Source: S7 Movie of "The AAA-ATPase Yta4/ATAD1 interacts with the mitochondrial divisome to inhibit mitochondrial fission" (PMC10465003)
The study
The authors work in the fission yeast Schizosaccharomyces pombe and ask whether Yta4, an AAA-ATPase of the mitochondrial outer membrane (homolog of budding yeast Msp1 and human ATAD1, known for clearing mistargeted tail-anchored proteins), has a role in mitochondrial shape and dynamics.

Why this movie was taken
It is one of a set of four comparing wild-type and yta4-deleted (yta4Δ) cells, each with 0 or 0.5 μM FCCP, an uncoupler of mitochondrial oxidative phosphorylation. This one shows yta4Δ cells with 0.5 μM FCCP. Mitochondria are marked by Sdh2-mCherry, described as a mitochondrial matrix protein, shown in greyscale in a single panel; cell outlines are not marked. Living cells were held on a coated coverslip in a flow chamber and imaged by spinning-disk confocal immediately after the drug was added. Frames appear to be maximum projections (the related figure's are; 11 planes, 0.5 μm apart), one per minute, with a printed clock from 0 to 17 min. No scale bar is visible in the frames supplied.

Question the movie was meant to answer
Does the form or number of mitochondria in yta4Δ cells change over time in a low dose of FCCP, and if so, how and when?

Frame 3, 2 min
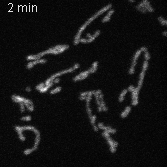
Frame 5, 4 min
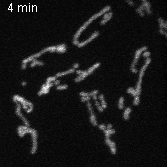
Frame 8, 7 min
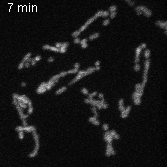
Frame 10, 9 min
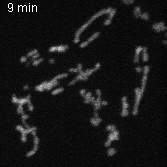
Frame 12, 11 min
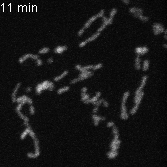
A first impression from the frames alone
Short episodes of beading and apparent fragmentation that reverse within 2-3 min, at different times in different cells. Seen: the uppermost tubule is smooth at frame 6, beaded and gapped at frames 7-8, and a nearly complete U in the same place at frame 9. The bottom mitochondrion is in separate lumps at frames 9-10 and one elongated body at frame 11. The lower-left bridge is also beaded around frame 10 and smoother by frame 12. Inference: recovering the original outline so quickly is unusual for complete division, dispersal and re-fusion. Some gaps may instead be transient constriction or pearling that empties the narrow stretches of marker while the membranes stay continuous. In other cells, calcium, osmotic or uncoupler stress can produce such shapes. If so, counting gaps overestimates division, and pearling might itself be sensitive to Yta4 or FCCP.

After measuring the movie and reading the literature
Yeast mitochondria break and rejoin within minutes
In two of six places examined in this film of mutant yeast, a mitochondrion looked broken into lumps and was joined again one to three minutes later; similar breaks and rejoinings occur without the drug and fit the fast division and fusion already measured in this mutant, although a brief narrowing without true division cannot be ruled out.

What is untested comes first. The film has one matrix-facing marker and one frame per minute, so it cannot show whether the outer membrane was cut in any gap. The cause of the gaps is therefore inferred.

The observation is real, but narrower than first written. Of three named places, two show a clear gap that closes, and one regains its outline. In the uppermost cell a continuous U (frame 6) becomes lumpy, then gapped (frames 7-8), and is nearly whole at frame 9. The deepest dip along it goes 0.48, 0.31, 0.25, 0.58 of the median, and the object count 1, 2, 3, 1, while area and summed signal hold. The bottom mitochondrion separates at frames 9-10 and rejoins at frame 11 in a new shape. The lower-left bridge never clearly breaks, and the left-middle mitochondrion breaks and stays broken.

Brief gaps are not special to this treatment: 4 of 5 other movies show them. Without FCCP, one yta4Δ cell breaks and rejoins twice and another does so repeatedly at one site. Wild type shows it with and without drug; in one untreated wild-type cell I saw none. The paper's rates for untreated yta4Δ, about 0.85 fissions and 0.65 fusions per minute (Fig 1G), make two rejoinings in one minute a roughly 14% event if independent. So quick recovery alone is no evidence against division.

Some evidence does favour constriction. The lower half of the U thickens by about 20% as the gaps form and thins again by frame 10, and no other movie clearly shows several lumps in a row. But the same stretch was nearly as thick at frame 4, before any gap, and whole-cell width shows no clear rise. In 0.5 µM FCCP, cells without Dnm1 look tubular, at three time points only. I put fission and fusion at about 70% and constriction at about 25%.

Reversible beading is already known in mammalian cells (PMC5472732) and Aspergillus (PMC9410301), where the uncoupler CCCP made it irreversible. The source figure prints this episode, with an arrow at 6 min and the mitochondrion nearly whole at 8 min, without comment. Its conclusion rests on 20 cells whose number rises, and this field also ends more fragmented. What remains is that one arrowed example was transient.

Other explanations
1. Transient constriction or pearling with continuous membrane: about 25% for the uppermost episode (raised from 15%). For: local thickening that peaks with the gaps and is gone by frame 10 (widest point 5.96 to 7.33 to 6.00 px); frame 9 is joined but still uneven (brightness variation 0.29); several lumps at once, same outline after, signal conserved; the paper reports constriction without fission in yta4Δdnm1Δ. Against: a similar width (6.80 px) at frame 4 before any gap, and the thickening could be a piece folded sideways or overlapping; whole-cell median and 90th percentile width show no clear rise (4.85 to 5.21 and 6.86 to 6.70 px, frames 6 to 8), nor does the field; the paper reports that constriction at 2 µM, not 0.5 µM.
2. Movement in depth or overlap in a projection: about 5% for the uppermost cell, more for the crowded bottom cell and bridge. Against: 11 planes, steady area and signal.
3. Noise, bleaching or a bad frame: under 1%. Gaps are several pixels long and other tubules in the same frames stay continuous.

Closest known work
Nearest opened: PMC10465003 (source): same cells, raised fission and fusion counted in untreated yta4Δ; this episode is printed but its reversal is not discussed. What is left: only that one arrowed 'fragmented' mitochondrion in Fig 2A was whole again about 2 min later.
PMC5472732 (opened): spontaneous, repetitive, reversible beads-on-a-string constriction of the inner compartment in neurons and other mammalian cells, unsynchronised, seen with a matrix marker; long CCCP makes it irreversible. Differs: mammalian, raised by Drp1 inhibition, more than a matrix marker used.
PMC9410301 (opened): Aspergillus nidulans fission mutants; spontaneous constrictions and reversible ones with H2O2, but irreversible with CCCP. Differs: fission-defective cells, outer membrane labelled.
PMC13627768 (opened): pearling review; a matrix-only contour cannot prove that both membranes are continuous.
Abstract only: PMC11423663, rosary-like mitochondria with Dnm1 at constrictions in yeast lacking Atg44; PMC12215465, stable Dnm1-made constrictions in respiring budding yeast.

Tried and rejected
Shortest-path trace of the U: reliable at frames 4-10; at frames 3 and 12 it took another branch and was not used. Object counts at three thresholds: the uppermost episode survives all three; many one-object changes do not, so only rises of two or more are compared. A straight profile at S6 frame 5 gave a false dip of 0.18 by missing a tubule that is continuous in a check. My first report relied on field-wide width to argue against bulging; a local measurement found thickening in the uppermost cell, so that argument was dropped and the odds changed.

